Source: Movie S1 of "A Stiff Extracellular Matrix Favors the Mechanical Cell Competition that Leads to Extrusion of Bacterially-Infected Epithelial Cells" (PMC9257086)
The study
The authors combine a computational model with cell culture experiments to ask whether the stiffness of the extracellular matrix affects the mechanical competition between uninfected epithelial cells and neighbours infected with Listeria monocytogenes.

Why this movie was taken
It is the baseline without infection. Confluent MDCK (dog kidney epithelial) monolayers sit on collagen I-coated polyacrylamide hydrogels containing fluorescent tracer beads, and are imaged from about 24 h after seeding. Upper row: soft gel, 3 kPa. Lower row: stiff gel, 35 kPa. Left column: phase contrast of the cells. Middle: magnitude of the deformation the cells impart to the gel, calculated from bead displacement relative to a cell-free reference image (0 to 0.25 µm, blue low, yellow high). Right: magnitude of the traction stress the cells exert on the gel, calculated from those deformations (0 to 100 Pa, same colours). One frame every 10 min; the printed clock runs from 0.17 to 8.17 h. Scale bar 50 µm.

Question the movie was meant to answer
Do the matrix deformations and traction stresses of an uninfected epithelial monolayer depend on gel stiffness, and how do they behave over time?

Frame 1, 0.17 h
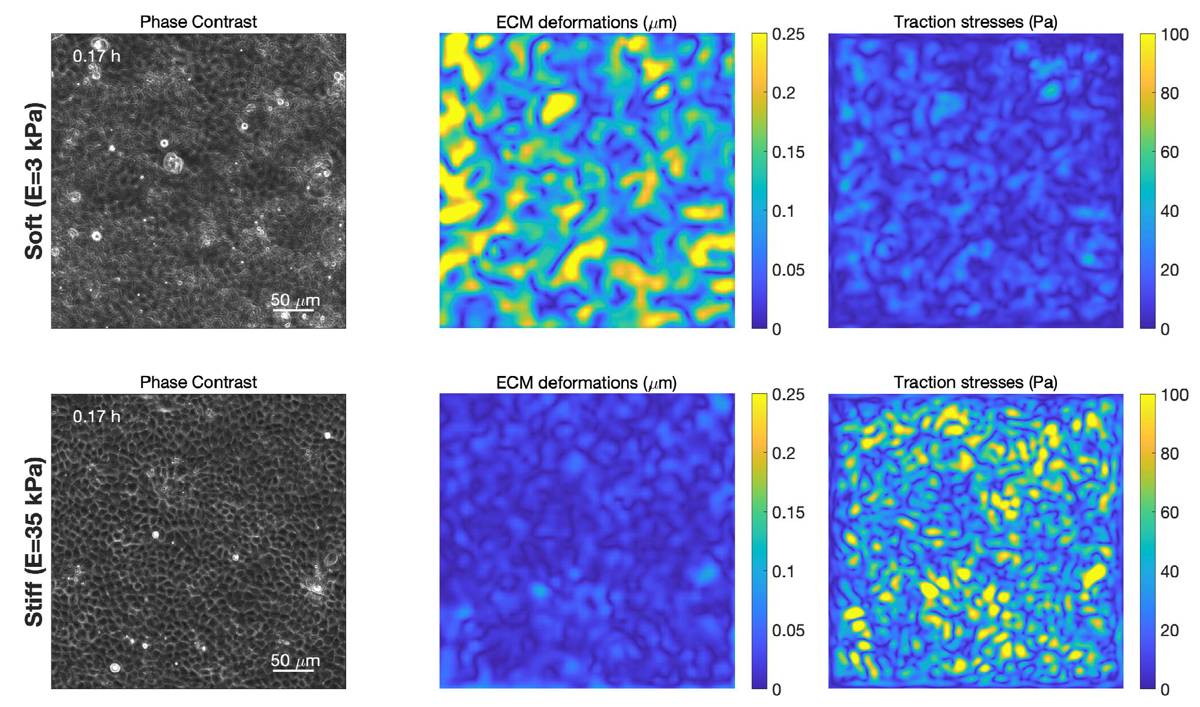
Two confluent MDCK sheets are pulling on their collagen-coated gels, one soft and one stiff. In such epithelia, actomyosin generates tension that E-cadherin junctions pass between neighbours, while integrins bound to collagen transmit the unbalanced part to the matrix. The gel strains until its elastic resistance balances that pull. The experiment asks whether cells keep deformation or force constant as stiffness rises, or adjust their contractility, as integrin adhesions do in many cell types by reinforcing under load.

Both sheets are already closed, with tightly packed cells and no gaps; the few bright, rounded bodies are probably dividing cells or dying cells shed from the layer. On 3 kPa, the cells displace the matrix by about 0.1 µm on average, with patches above 0.25 µm, most strongly along the left margin; patches are typically about two cells wide. Yet they exert mostly 5–20 Pa. On 35 kPa, they barely move it, mostly below 0.05 µm, but traction averages about 40 Pa and reaches 100 Pa or more in roughly cell-sized foci. Patches of strong pulling beside quiet zones suggest that forces largely balance locally within the sheet. The stiff-gel cells therefore appear to pull harder, although stiffness also multiplies bead-tracking noise in calculated traction. One frame cannot show whether these foci persist.

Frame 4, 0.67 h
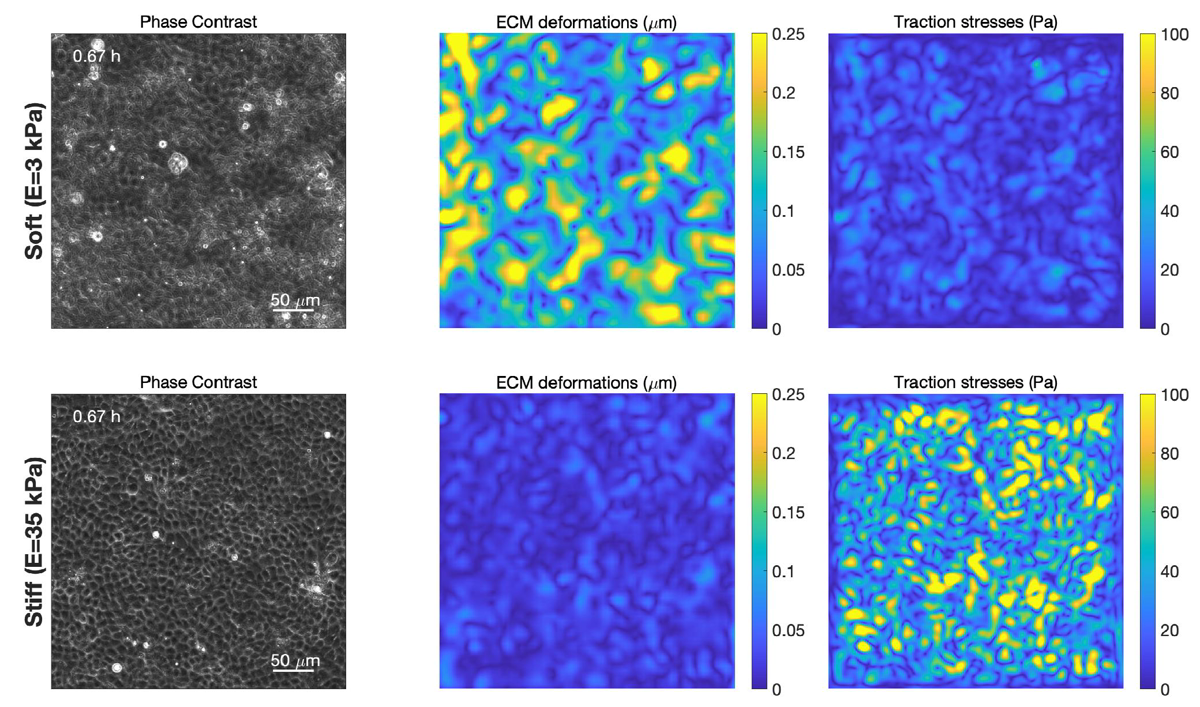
Both sheets keep their overall level of pull while redistributing where they apply it. On the soft gel, the strong deformation patch in the upper middle persists through the half hour, while patches in the lower half change shape, fade or emerge and the strong band along the left margin begins to break up; traction stays mostly at 5–20 Pa. On the stiff gel, some foci near or above 100 Pa last across several frames, such as those near the right margin, while others split, dim or appear nearby. The cells hardly change neighbours meanwhile, so the force pattern remodels faster than the tissue rearranges. This probably reflects shifting actomyosin activity, adhesion turnover and small cell movements, none of which is labelled here.

Gradual, frame-to-frame evolution makes the stiff-gel foci unlikely to be purely random tracking noise, though an error in the shared cell-free reference could also persist. The stiffness contrast itself is unchanged: larger matrix strain on soft, higher traction on stiff.

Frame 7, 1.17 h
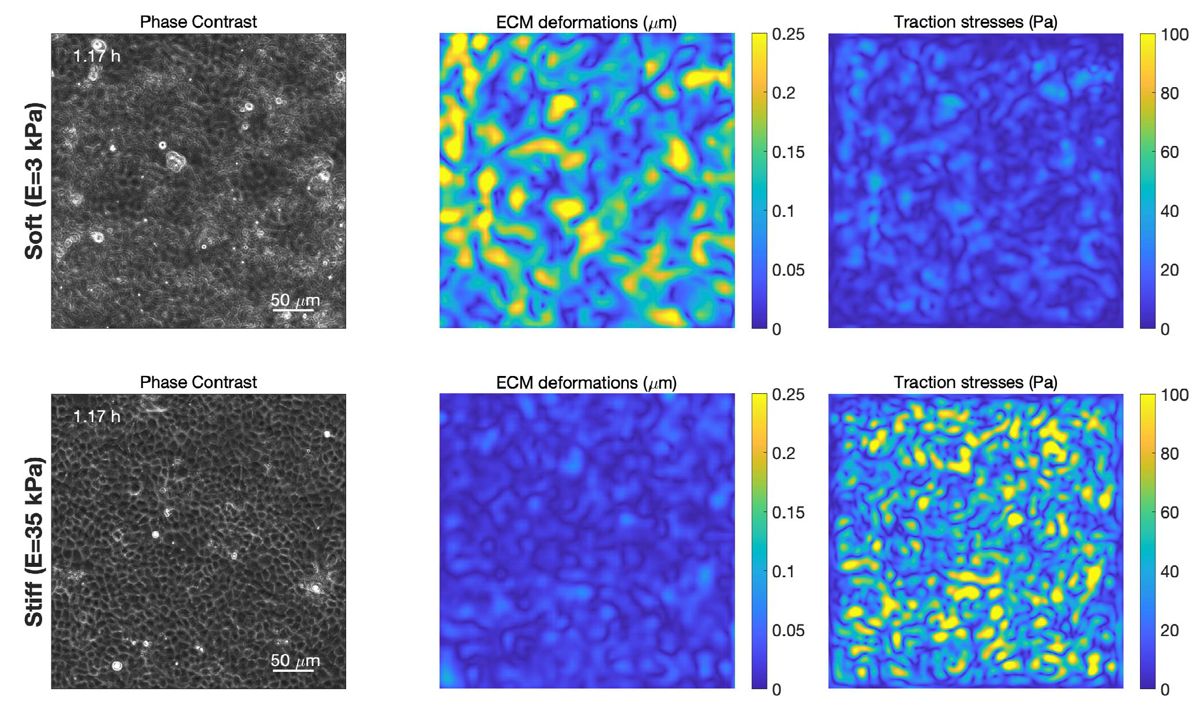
Both sheets continue to redistribute their pull, and the soft-gel sheet is easing slightly, mainly at one side. Its cells hold the upper-middle and right-hand deformation patches, but release part of the strong band along the left margin, where mean deformation has fallen by about a sixth since 0.17 h; broad patches in the lower half thin or break up, and an arc strengthens near the centre. Traction remains low. On the stiff gel, the overall level holds while a ring of high traction in the lower right opens and fragments within about 20 min, and a horseshoe forms in the upper right by 1.17 h. A ring with a quiet centre is what a cell or small group pulling inward would produce, but magnitude alone cannot show direction. Such transient assemblies probably reflect pulses of contractility or adhesion turnover, although tracking noise may contribute.

Cell packing barely changes. Most bright bodies persist for the full hour without visible division, favouring shed or dying cells over mitoses; the large body on the soft gel becomes more angular. On the stiff gel, a small bright patch appears among flat cells at the upper right by 1.17 h, probably a cell starting to change shape.

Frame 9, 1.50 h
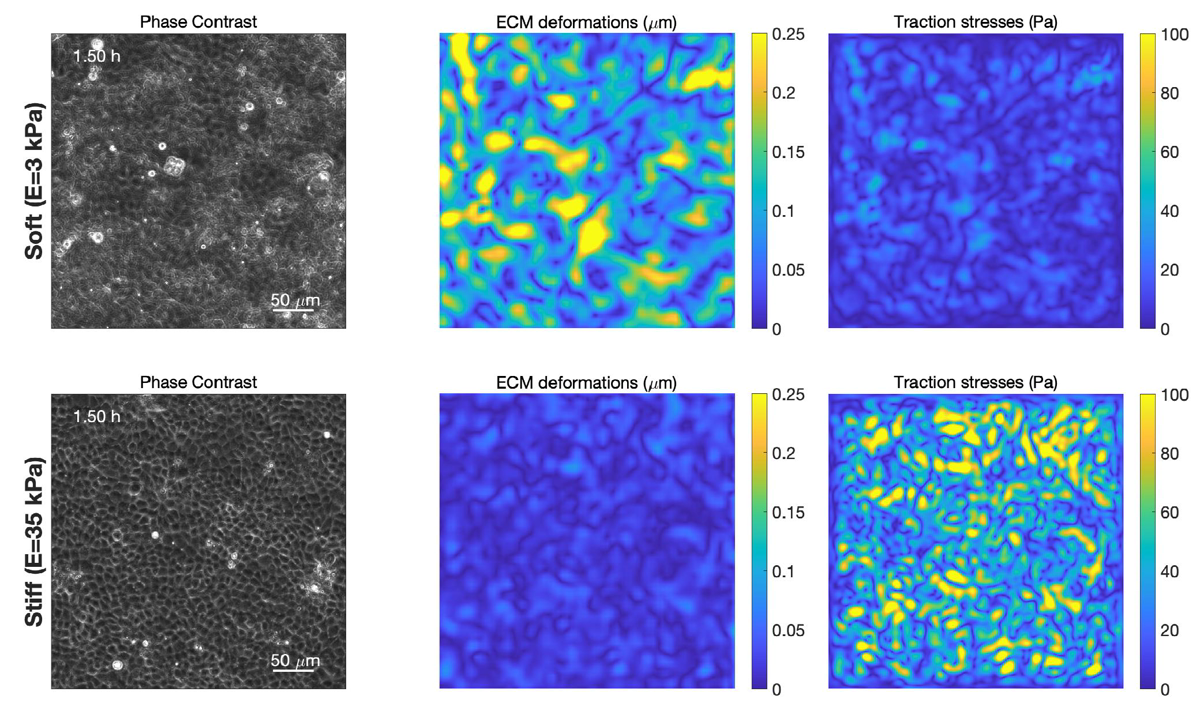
Both sheets keep their level of pull while cells relocate it, and the patterns do not turn over at one rate. On the soft gel, the cells sustain and enlarge the deformation patch just below the centre and consolidate those along the upper left and upper right, while patches at mid-right and lower right weaken. On the stiff gel, the upper-right horseshoe breaks into elongated streaks within 10 min, the paired bars in the lower middle split and shrink, and foci strengthen along the top. The horseshoe was therefore not a stable contractile unit.

Soft-gel deformation may look steadier partly because each patch sums forces from neighbouring cells through the elastic gel, whereas traction maps sharpen local changes and noise. Slow drift in the balance of contractility between neighbours probably underlies the longer-lived patches.

Some cells are probably leaving the sheets. Beside the large soft-gel body, a faint ring at 1.33 h becomes a bright rounded body at the same spot by 1.50 h, and the stiff-gel bright patch at the upper right enlarges. Emergence in place with no gap fits extrusion better than drifting debris, though it could also be mitotic rounding.

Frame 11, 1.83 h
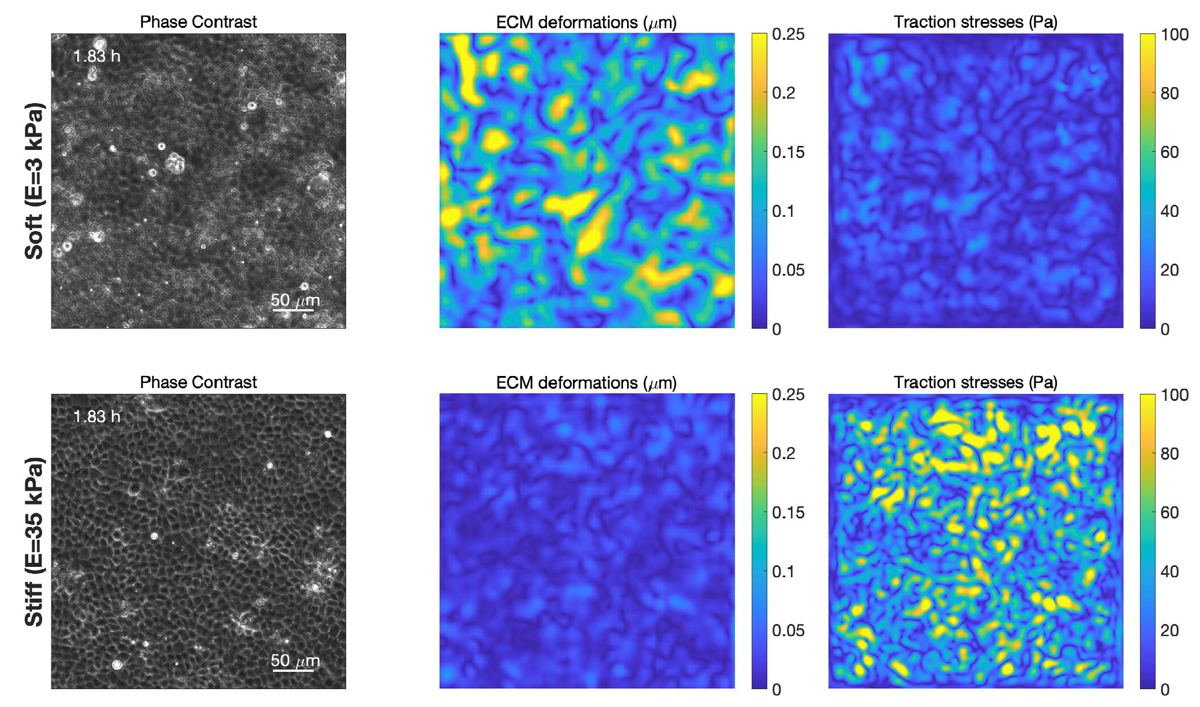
Both sheets keep redistributing their pull around a few longer-lived sites. Since 0.17 h the soft-gel sheet has eased by about a tenth in mean deformation, mostly because the left-margin band faded; the stiff-gel sheet holds its level. On the soft gel, the cells maintain the streak along the upper left and the pair of patches just below the centre, strengthen the lower-right patch, and lose most of the bar above the centre. On the stiff gel, the upper-middle cluster near or above 100 Pa persists while its foci merge and reshape, and the upper-right streaks condense into compact foci. The right-hand arc and lower-middle bars break up within 10 min. Long-lived pulling regions thus occur on both gels, probably where neighbours' contractility stays unequal while individual adhesions turn over, though a fixed reference error could also contribute.

The stiff-gel sheet probably extrudes a cell: the bright patch at the upper right contracts to a compact, round body by 1.67–1.83 h, with packed cells all around it. In the lower right, borders brighten and converge on one point by 1.83 h, as if neighbours are being drawn inward. The large soft-gel body now resolves into rounded lobes, more like a clump of shed or dying cells than one cell.

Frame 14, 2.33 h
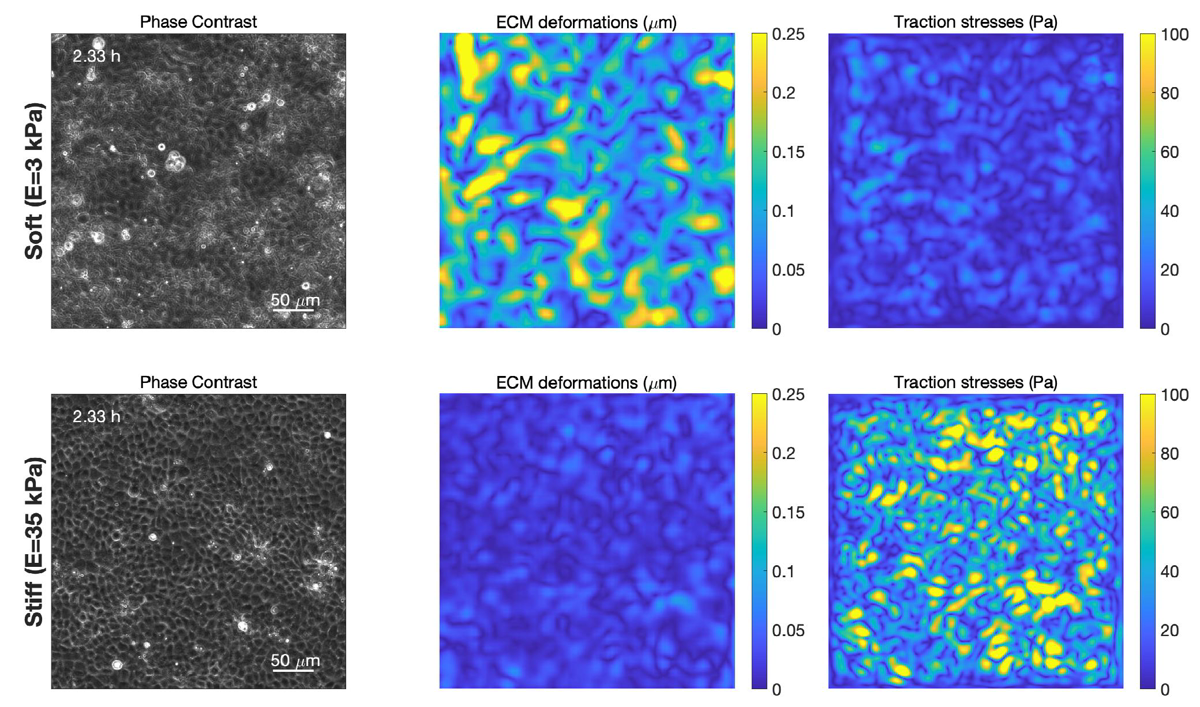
Both sheets keep relocating their pull, and the stiff-gel sheet is very probably expelling a cell. In the lower right, the point where borders converged at 1.83 h carries a small bright body by 2.00 h, which enlarges by 2.17 h and persists at 2.33 h while the surrounding bright borders shrink. No gap opens, so neighbours have probably closed beneath the departing cell; in other MDCK monolayers basal sealing takes about 30 min [PMC7810754]. Mitotic rounding alone would not explain the converging borders so well. Traction within about 20 µm shows no unusual rise; the foci near or above 100 Pa that strengthen by 2.33 h lie some 50 µm away, and similar clusters form elsewhere. The upper-middle cluster meanwhile breaks into smaller foci.

On the soft gel, cells build elongated deformation patches at mid-left, with a faint matching traction rise, as those just below the centre narrow and the lower-right patch fragments. The upper-left streak endures. A cell at the upper right rounds up in place by 2.00 h without a visible gap, perhaps another extrusion. The gel contrast holds, consistent with local redistribution of force, not sheet-wide relaxation.

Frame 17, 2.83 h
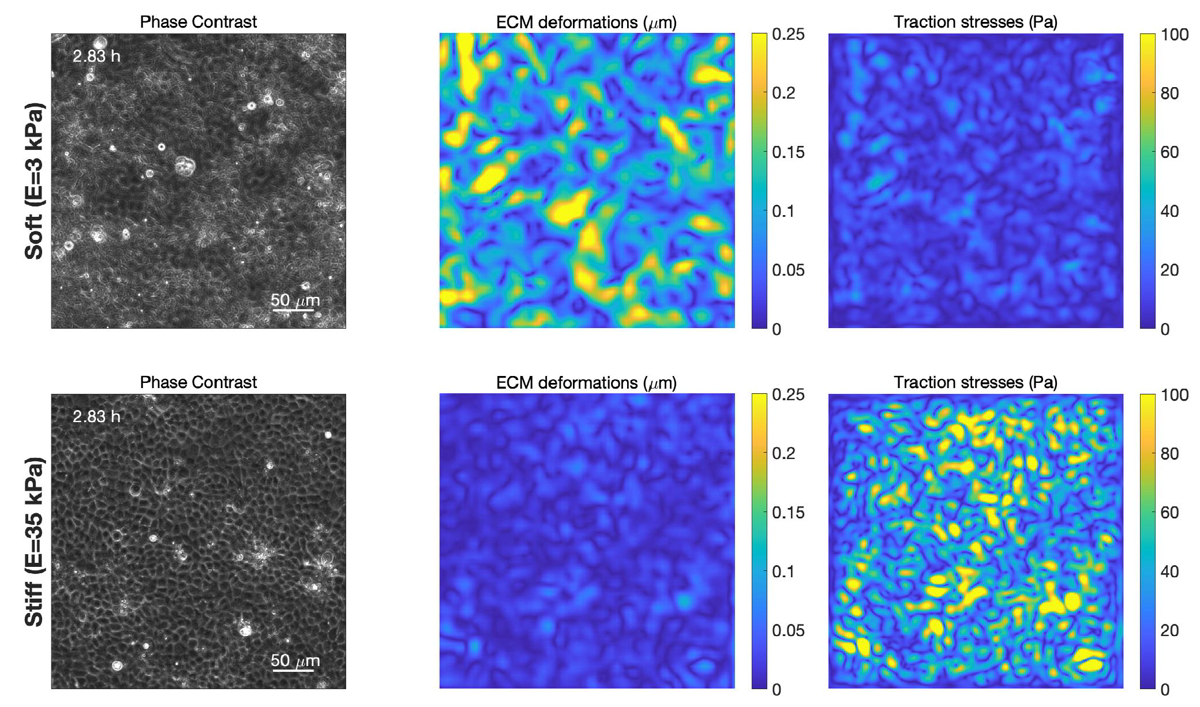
Both sheets keep shifting their pull around while preserving the gel contrast, and on the stiff gel a few sites outlast the turnover of individual foci. The cells there hold a lower-middle cluster near or above 100 Pa from 2.50 h onward. Toward the right, foci fade at 2.50 h and regather by 2.83 h over a faint local rise in deformation. The cell expelled in the lower right stays as a bright body throughout, so its presence alone does not set the pull; one brief square-edged focus is probably a tracking error.

A second stiff-gel cell probably leaves left of the centre: bright granules appear at 2.50 h in a flat area and become a rounded body at the same spot by 2.67 h, with no gap. Right of the centre, bright, radiating borders strengthen into a broad patch, perhaps where neighbours stretch toward several crowded or dying cells.

On the soft gel, cells merge the mid-left deformation into fewer patches, broaden the one below the centre and build a streak at the upper right. The large clump rounds up and shifts roughly 8 µm over an unmoved sheet, supporting shed cells lying loosely on top.

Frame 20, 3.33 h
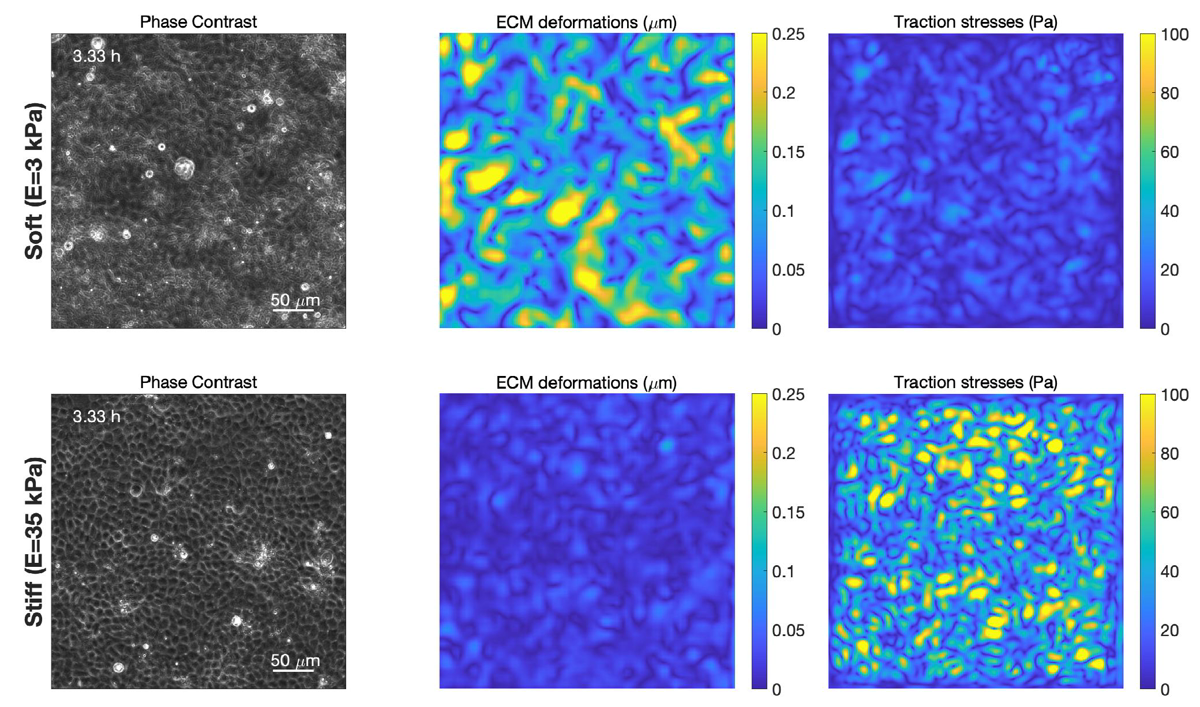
Both sheets keep their level of pull while some long-lived sites give way. On the soft gel, the cells finally release most of the upper-left deformation streak, which shrinks to a short patch. They strengthen the mid-left patches and branch the upper-right streak into a broader arc. The patch just below the centre endures, so sites persist for hours without being permanent; such decay also argues against a fixed reference error as the sole source of that streak. On the stiff gel, the lower-middle cluster survives to 3.17 h and then splits into compact foci, while foci gather along the top.

The extrusion in the lower right is now complete. The bright body slides about 12 µm by 3.00 h, and the place it left is covered by packed cells with only a few bright granules, so the sheet had closed beneath it. The converging borders there relax, so neighbours' stretching was reversible, probably as they evened out in height and shape. The broad bright patch right of the centre remains, and the rounded body left of the centre stays in place. None of this changes the sheet's overall traction visibly.

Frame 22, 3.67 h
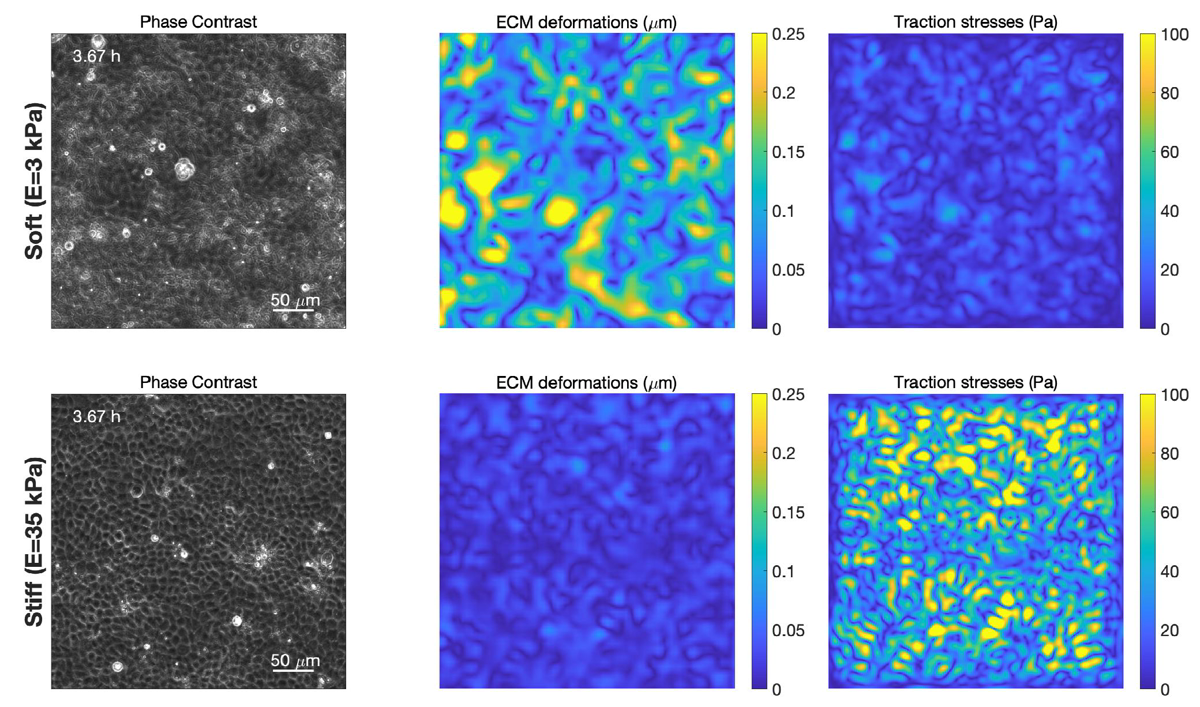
Both sheets keep the same gel contrast, but the soft-gel cells concentrate their pull into fewer sites. At mid-left they strengthen deformation over 20 min and join part of it into a chain. The patch just below the centre becomes compact, and the arc below it extends toward the lower right, while the upper-right arc breaks up. Traction below the centre rises from about 33 to 40 Pa, while the mid-left peak stays near 45 Pa, as it has for over an hour. Contractile imbalance between neighbours has probably grown below the centre, although traction is derived from deformation and so is not independent confirmation. Two small rounded bodies emerge above the sheet beside an older one near the clump, probably shed cells or fragments of one.

On the stiff gel, cells build a cluster in the upper middle by 3.50 h that lasts to 3.67 h. The lower-middle stack gains a focus and becomes a diagonal chain, close to where the extruded cell now lies. Whether a cell lying on top affects pulling beneath is unclear; the closely spaced foci may partly be tracking noise. Packing stays intact, and the sites of earlier extrusion remain closed.

